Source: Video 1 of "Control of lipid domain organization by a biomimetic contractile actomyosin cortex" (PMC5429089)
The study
The authors rebuild a minimal actin cortex without cells. Biotinylated rabbit skeletal actin filaments, stabilised with phalloidin, are attached through neutravidin to a biotinylated lipid in a flat lipid bilayer supported on mica. The bilayer separates into liquid-ordered (Lo) and liquid-disordered (Ld) domains. They ask how the actin layer and myosin motors relate to the lateral organization of these domains.

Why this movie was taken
It belongs to the experiments in which myofilaments (synthetic myosin filaments) and ATP are added to the assembled actin layer. The membrane is DOPC:DPPC:cholesterol 1:2:1. Top panel: DiD, which labels the Ld phase (bright; Lo is dark). Middle: actin filaments labelled with Alexa-488-phalloidin. Bottom: merge, DiD red, actin green. Myosin is not labelled. TIRF microscopy, one image every 5 s; the printed clock runs from 0 to 995 s. Contraction assays were set up at room temperature (about 24 °C). Scale bar 10 µm. The file repeats many frames. The exact moment of myofilament addition relative to 0 s is not stated.

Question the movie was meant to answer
What happens, if anything, to the actin layer and to the lipid domains over time once myofilaments and ATP are present?

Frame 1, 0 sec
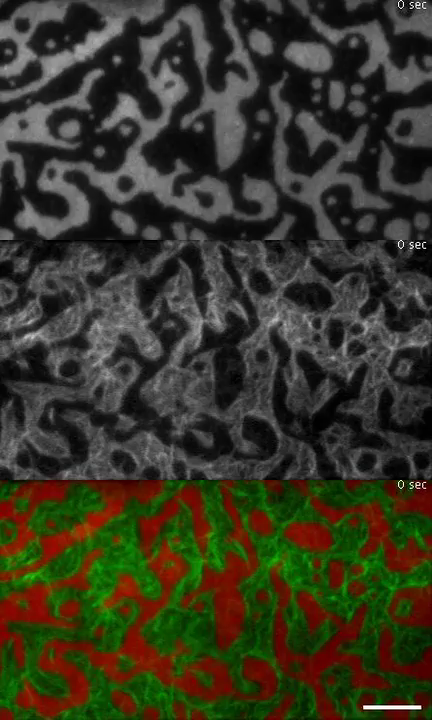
This is a cortex pared down to a membrane, filaments, anchors and a motor. Neutravidin ties phalloidin-stabilised actin filaments to biotinylated lipids in a bilayer that has separated into a tightly packed, cholesterol-rich Lo phase and a more fluid Ld phase. The anchors can diffuse within the bilayer, so a force on actin could be passed to the lipids. Myofilaments are bipolar: with ATP, their heads walk toward barbed ends and can slide filaments past one another, or bend and break them. Phalloidin suppresses depolymerisation, so any rearrangement should be mainly mechanical. The experiment asks whether that stress stays in the actin or also moves the domains.

At 0 s the actin is organised by lipid phase. Filaments form a fine, continuous meshwork over the DiD-dark Lo regions and are nearly absent from Ld, probably because the anchor lipid prefers Lo. Some filaments bend along domain borders, and brighter strands suggest local bundling. No dense actin foci have formed, so contraction is not yet evident, although unlabelled myosin may already be present. The domains are branched and angular, whereas line tension alone would round them as it has many small Ld islands; the attached actin probably holds these shapes.

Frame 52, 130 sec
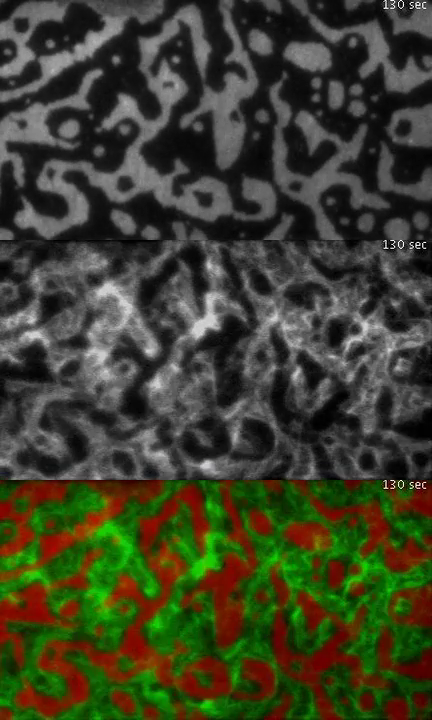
The actin layer has begun to contract, quite abruptly. The meshwork keeps its layout until about 95 s; by 105 s strands over Lo are rearranging and brightening, and by 115 to 130 s actin has gathered into dense patches. Since phalloidin limits turnover, the patches are probably existing filaments pulled together by myosin. In a related minimal cortex, filaments stayed intact without myofilaments and rearranged as soon as they were added (PMC3545444). The quiet start may therefore simply precede their arrival, or reflect myofilaments landing and building up force; unlabelled myosin leaves this open. The actin is out of focus in this one image, so its missing fine filaments should not be read as lost.

The lipid phases respond almost at once, but only locally. The thin Ld neck joining the arch-shaped domain to the central Ld domain starts to narrow as the densest actin patch gathers across it, which suggests that contracting actin carries its anchors, and Lo lipid, into that neck. Earlier, between 80 and 85 s, a small DiD-poor spot appears inside the central Ld domain within a single imaging step, before actin contracts nearby; it could be new Lo, a defect or something landing on the membrane. Elsewhere the branched outlines persist, so most actin rearranges without visibly dragging phase boundaries, perhaps with anchors slipping through the lipid.

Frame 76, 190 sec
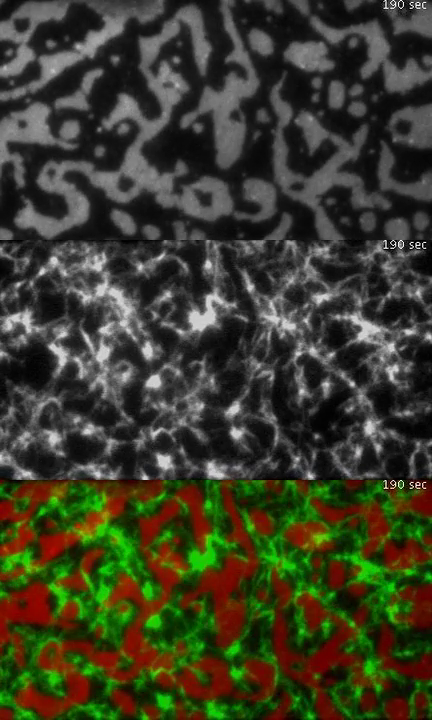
Contraction now spreads through the whole actin layer, turning a meshwork into a network of star-shaped foci. From 140 to 160 s the strands sharpen and the first clusters compact. By 190 s many dense foci, some joined by taut-looking strands, have formed as the mesh between them empties. Myosin is probably sliding and buckling filaments inward, and each focus gathers its own neighbourhood because a weakly connected network transmits force only a short way.

Actin no longer follows the lipid pattern as closely: parts of Lo are now bare, and some strands cross Ld. The membrane now yields where actin crosses it. The thin neck between the arch-shaped Ld domain and the central Ld domain parts by about 145 to 160 s, exactly where the largest actin focus has formed, and the cut ends draw apart. Actin gathered there before the neck gave way, an order that favours anchors pulled with the actin dragging Lo lipid into the gap. A second narrow Ld neck on the left thins and pinches off, and a rounded Ld island next to an actin cluster becomes irregular. Line tension alone could also sever thin necks, but these two were stable until actin moved. Most other domains stay in place.

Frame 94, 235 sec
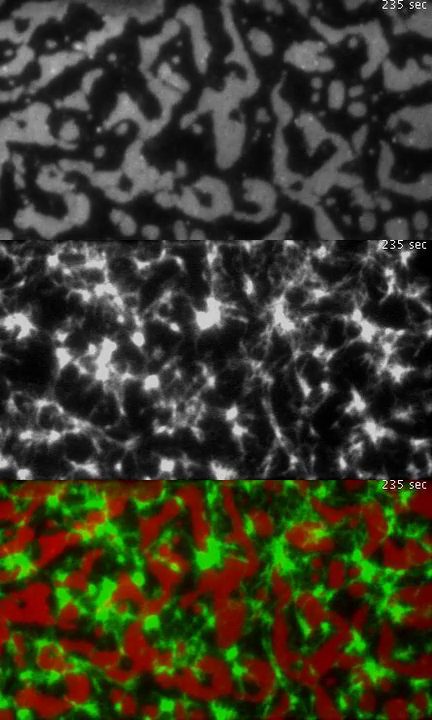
Contraction moves from gathering filaments to compacting them. Foci that existed at 190 s become more compact and better separated while their surrounding haze of fine actin empties. In the left half, a short strand and neighbouring clumps draw together into one large aggregate, mostly by 220 s. Most foci barely travel, so each is probably balanced by pulls from several sides or held by its membrane anchors. Some links between foci thin or vanish, as if pulled in or broken. As the layer divides into separate clusters, force should travel less far. Other stretches remain filamentous, so contraction is uneven and incomplete.

The membrane yields further, mainly at narrow places under actin. In the large Ld domain at the right edge, the rim enclosing an Lo pocket gives way, and an actin focus now lies across the opening, joining pocket to surrounding Lo. Nearby, the tip of one arm of the X-shaped Ld domain separates close to where an actin strand had crossed it, and at upper left the thin tail of a long Ld strip breaks. Repeated cuts beneath moving actin fit anchors dragging Lo lipid through Ld barriers, but freeing borders from actin would also let line tension reshape them. The broad domain layout persists.

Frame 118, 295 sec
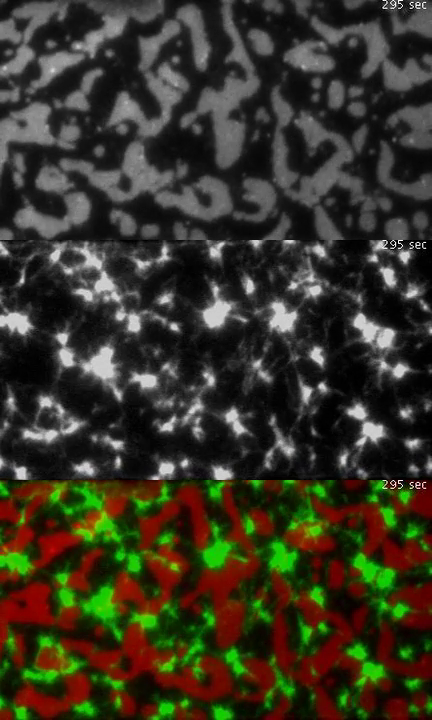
Contraction continues mainly by reeling in the remaining strands, so the layer is becoming separate clusters. The large foci at and right of the centre round up as their arms shorten. Right of centre near the lower edge, a long forked strand retracts from its upper end, mostly after 265 s, into a shorter, still forked clump. At lower left, the strand leading away from an actin ring parts by about 275 s. Either could be a strand that lost an attachment and was pulled in by myosin, although breakage would look similar. Much of the fine mesh is gone. Most foci stay put, as expected if they have lost partners to pull against or remain anchored.

The Ld phase is now being cut into pieces at several places within this minute. Left of centre, a narrow Ld neck parts and its lower stump rounds while an actin focus spreads across the gap. At lower left, the Ld ring inside the actin ring separates from its S-shaped neighbour and thins where it joined the arm beside it. Below the X-shaped domain, the neck of its lower leg thins. Cuts that coincide with contracting actin strengthen the case that anchored actin carries Lo lipid into Ld, with line tension then rounding the ends; the order of cause remains unproven.

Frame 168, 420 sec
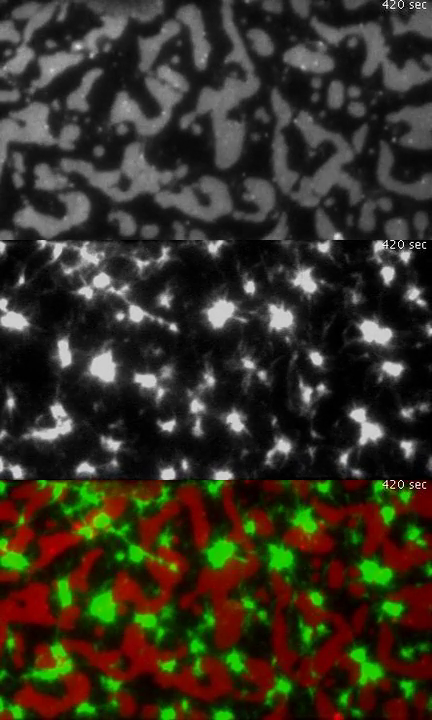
Contraction is slowing into local compaction: most foci hold position while myosin probably pulls in their remaining arms. At left, two adjoining clumps fuse into one elongated focus by about 400 s, and the large aggregate beside them loses its tail. Toward the right edge, a pair of foci merges, while loose strands above the oval Ld domain gather into a new focus. A strand below centre instead divides into separate clumps, so the network is both coalescing and breaking up. Persistent mesh at upper left shows that contraction is still incomplete.

The most telling membrane response is at lower left, where an actin ring around an Ld island draws nearly shut, much of it collapsing into a clump, and the island becomes smaller and irregular. Inward-moving anchors probably carry Lo lipid with them, displacing Ld. The X-shaped domain also loses limbs: its lower leg separates cleanly by about 345 s, and the end of its lower right arm breaks off near a large actin focus. Elsewhere, two Ld pieces at left, held by a thin waist, broaden into one elongated domain, and the oval Ld domain smooths; line tension could do both once actin constraints loosen.

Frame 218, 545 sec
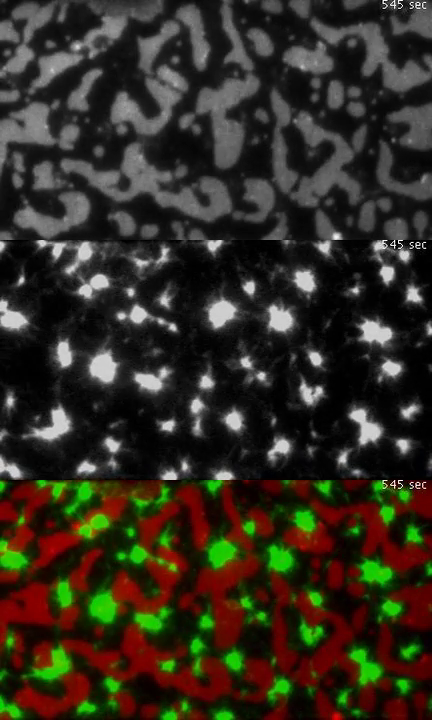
Contraction is finishing rather than advancing: established foci hold position while the last connected filaments collapse into them. Much of the mesh at upper left, the main holdout at 420 s, loses its links and becomes compact foci, leaving only a hazy remnant near the top edge, and the strand tying it to the tailed focus below thins and disappears early in the interval. Left of centre, a clump absorbs its small neighbour by about 500 s, and loose filaments between the arms of the X-shaped Ld domain condense into a forked clump. Myosin probably still pulls within foci, but few links remain to carry force between them.

The membrane keeps responding near actin. In the upper-left Ld domain, a DiD-dim patch becomes enclosed by Ld between about 450 and 510 s, with an actin focus over it; by 545 s the rim looks broken again, though a refocus at that moment may reveal a gap already there. Collapsing actin may have gathered its anchors and Lo lipid beneath it, although actin blocking DiD exchange is not excluded. At the central Ld domain, beside the largest focus, the slender right arm thins markedly and the small left arm is nearly cut off, as line tension would also predict. Most large domains persist, including beside stationary foci.

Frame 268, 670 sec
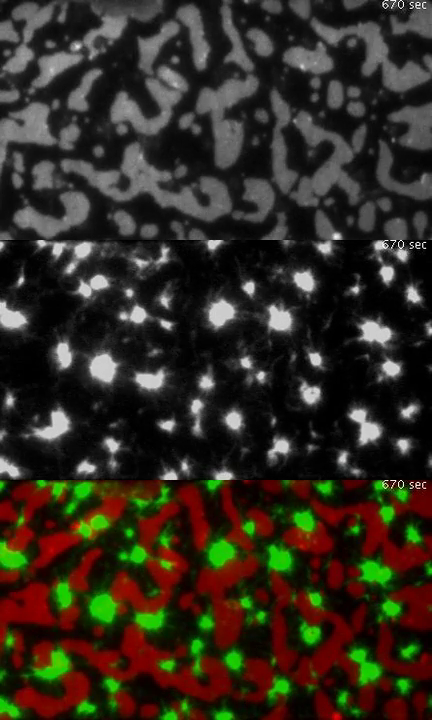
The actin layer is close to mechanical arrest: nearly all foci stay in place, and contraction continues only within clumps or across the shortest remaining links. Between the arms of the X-shaped Ld domain, the forked clump draws together into one compact focus, mostly by about 625 s. Left of centre, an elongated clump takes in the small neighbour at its edge, while the beaded strand on the tailed focus shortens into a single clump, its link to the focus thinning. Myosin is probably still active, since these local collapses continue, but the separated clusters have almost nothing left to pull on. ATP depletion could also contribute to the slowdown.

The membrane is quieter, but the central Ld domain is still coming apart. The thin right arm linking it to the Ld strip above parts by about 575 s beside the largest actin focus, its small left arm finishes detaching and rounds, and the neck between its upper bar and lower lobe narrows to about 2.2 µm. These cuts finish slowly beside foci that barely move, as expected of line tension completing necks that actin had already thinned. Elsewhere broad Ld domains keep their outlines. Less reshaping alongside slower actin movement fits coupling, without proving it.

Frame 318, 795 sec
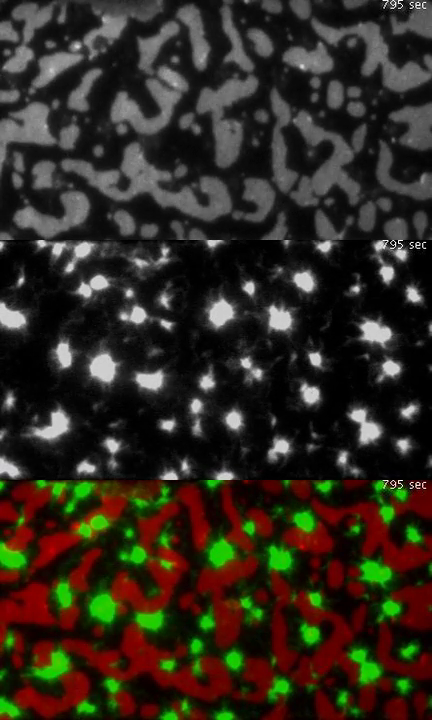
The actin layer has essentially arrested: over these two minutes the foci keep their neighbours and nearly all stay within about 0.2 µm of where they were. Between the arms of the X-shaped Ld domain, the notched focus fills in and becomes more compact. The exception is a pair of small foci right of centre, which draw together from about 3.3 to about 2.6 µm apart. Myosin probably still tightens filaments within reach, but with few visible links left, most clusters have little to pull on. Membrane anchors, or falling ATP, could also hold them in place, although a related minimal cortex also ended in isolated foci with ATP regenerated (PMC3545444).

Most lipid domains keep their layout, with no clear new fusion. The central Ld domain still changes beside that moving pair, its neck narrowing further from about 2.2 to 1.9 µm without parting, which fits local actin movement drawing Lo lipid into it. Large Ld domains elsewhere stay branched and curved although most of the mesh over Lo has cleared, so a dense attached network is not needed to hold these shapes. Drag from the mica support probably slows rounding by line tension, and sparse filaments below detection could still pin borders.

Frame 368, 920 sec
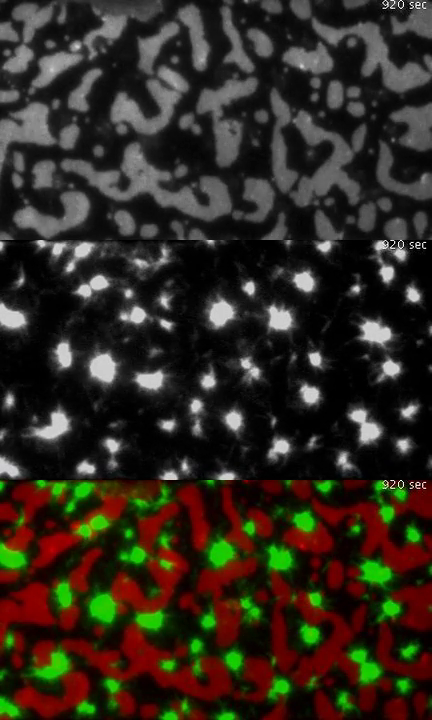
The actin layer remains arrested: over two more minutes nearly every focus keeps its place and neighbours, with no new large-scale coalescence. What activity remains is very local. Right of the lower centre, wisps of loose filament beside a focus gather into a short, brighter strand, and the two small foci right of centre keep approaching, to about 2.0 µm apart. Such small collapses suggest that some myosin may still be pulling, so lost connections between clusters probably explain the arrest at least as well as exhausted ATP. Foci also keep their fringes of short filaments, so compaction has stopped short of smooth, fully condensed clumps.

Most Lo and Ld domains keep their branched layout, with no clear new fusion or severing. The one neck that clearly changes is in the central Ld domain, just beside the approaching pair of foci: it narrows from about 1.9 to 1.2 µm but still holds. The membrane thus keeps reshaping where actin still moves, while similar Ld shapes beside stationary foci hold steady. That modestly favours moving actin as a contributor, though a neck already partly cut could also be thinning slowly under line tension.

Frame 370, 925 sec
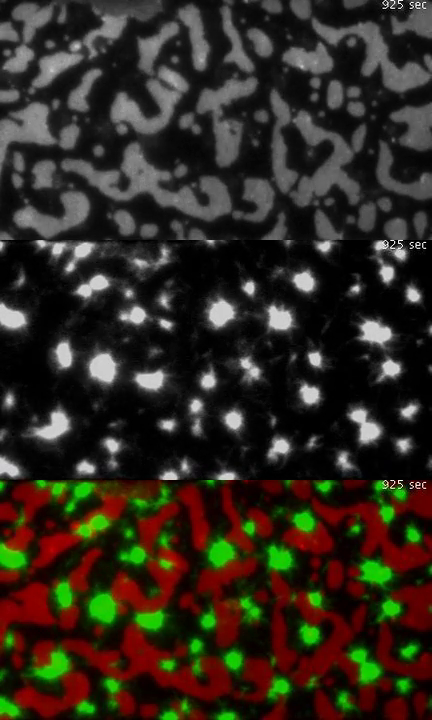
The system did not visibly change in these five seconds, a single imaging step. The actin foci keep their positions and neighbours, and the Lo and Ld domains keep their borders, including the narrow Ld necks. The foci look a little larger and their spiky fringes softer, but the actin is slightly out of focus here while the domain borders stay sharp, so this should not be read as clusters relaxing or filaments being lost.

So short an interval adds little about mechanism: even during active contraction, most clumps took tens of seconds to merge, so slow tightening by myosin would not show here. The stillness fits clusters that have lost their links to one another and rest on their membrane anchors, but it cannot separate that from ATP running low. Nor does it show whether the domains are at equilibrium or only relaxing too slowly to see.

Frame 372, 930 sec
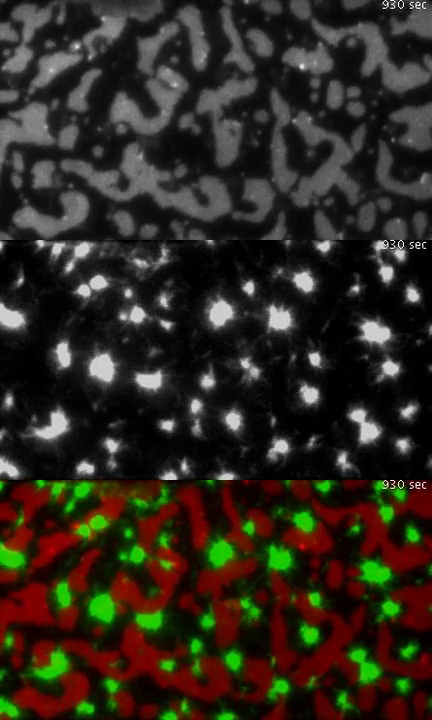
The system did not visibly change over this single imaging step. The actin foci keep their places and neighbours, and the Lo and Ld domains keep their layout, including the narrow Ld necks. Foci look smaller and spikier, and small DiD-bright specks stand out more clearly, but the Ld borders turn softer at the same moment. This is most likely a change of focal plane away from the bilayer, so it should not be read as renewed myosin contraction or as new lipid domains forming. The specks are probably small lipid vesicles or dye clusters, perhaps lying slightly above the membrane.

The crisper actin view does show that many foci still carry short filaments radiating from a dense core. These filaments probably have too few partners nearby for myosin to pull them in, or are held down by membrane anchors. That fits a contraction stalled by lost connections, though ATP depletion would look the same.

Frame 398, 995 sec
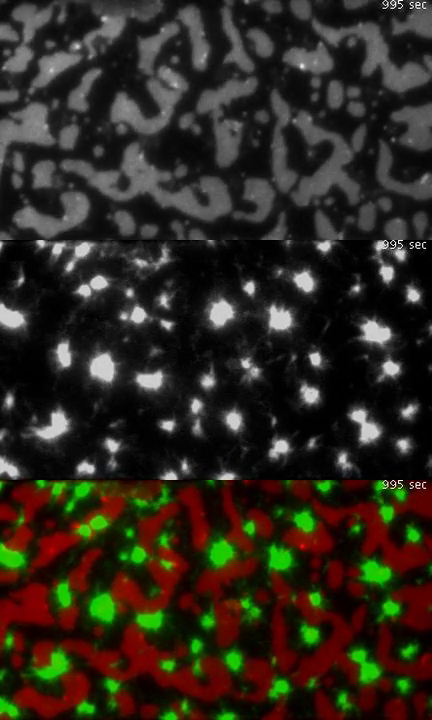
The system did not visibly change over this last minute. The actin foci keep their positions, neighbours and fringes of short filaments, the Lo and Ld borders hold, and the narrow Ld necks survive. The small DiD-bright specks also stay in place, as expected for vesicles or dye clusters stuck to the membrane.

This endpoint shows that contraction has reshaped the actin layer without erasing its lipid preference. Most large foci still lie over Lo, several nestled in the bays of curved Ld domains, as expected if clustered anchors remain in Lo; a few overlap Ld borders. Myosin has probably exhausted the connections it could pull through, though spent ATP is not excluded. Overall, the membrane changed mainly while actin was moving, by local cutting and smoothing, which fits force passing through the anchors. A control without myosin would be needed to separate that from line tension alone.

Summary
Neutravidin links stabilised actin to lipids in a phase-separated bilayer, so myosin pulling on filaments can also load the membrane. At 0 s, actin forms a meshwork over Lo and largely avoids Ld, probably because its anchors prefer Lo. The mesh keeps its layout until about 95 s, perhaps because myofilaments have only then arrived or built up. From 105 to 190 s actin gathers into star-shaped foci, and by 235 s these compact as the surrounding mesh empties. Most remaining strands are reeled in or break by about 545 s, leaving separate clusters. Only small local collapses follow, and the layer is essentially arrested from about 795 to 995 s, because links were lost, ATP fell, or both.

The membrane changes mainly while actin moves. A thin Ld neck narrows by 130 s and parts by about 145 to 160 s beneath the forming largest focus. More necks part, Lo pockets open and islands deform through 420 s, and the central Ld domain keeps losing arms until about 575 s. From 0 to 545 s, separate Ld pieces in view rise from about 37 to 50 while Ld keeps roughly 40% of the area. Most of this pattern then persists, except one central neck that thins from about 2.6 µm at 545 s to about 1 µm at 995 s, latterly beside two small foci still approaching each other.

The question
The actin layer contracts irreversibly, within the movie, from a Lo-associated meshwork into isolated foci. The lipid domains also reorganise: Ld is cut into shorter pieces, some borders smooth and some islands deform, but the phases neither mix nor lose their general placement. The movie answers what happens clearly, as 0, 160, 235, 545 and 995 s show. It answers why only partly. Membrane change begins with actin movement and slows with it, and several cuts lie under actin foci; at the first neck, actin gathered before the neck parted. This supports force passing through the anchors. Line tension released by actin clearing remains possible. Myosin is unlabelled, and no control without myosin or ATP is shown; in a related minimal cortex, actin filaments stayed intact without myofilaments (PMC3545444), which speaks for myosin acting on the actin but not for the cause of the lipid changes.

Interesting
1. Contraction makes Lo more continuous. Several Lo pockets enclosed by Ld at 0 s have opened or vanished by 545 s, while Ld fragments without losing much area. At the right edge, a pocket opens just where an actin focus crosses its rim. Actin may carry Lo lipid through Ld barriers. I am confident of the change, moderately of the cause. Tracking labelled anchor lipid, with and without active myosin, would test it.

2. Foci settle about 6 µm apart, with roughly 90% of their area over Lo, which covers about 60% of the membrane. Spacing could reflect how far the network transmits force, and placement the anchors' preference for Lo. The pattern is clear; its cause is uncertain. Varying filament length, crosslinking and anchor density, and repeating on a single-phase membrane, would separate these effects.

3. Most Ld domains stay curved and branched from 545 to 995 s despite sparse actin, while the neck beside the last moving foci keeps thinning. Substrate drag or residual pinning may trap a non-equilibrium pattern that yields only where actin still moves. The persistence and the thinning are clear, the mechanism a guess. Severing residual actin, or warming until the phases mix and then recooling, would show whether the shapes depend on pinning or history.

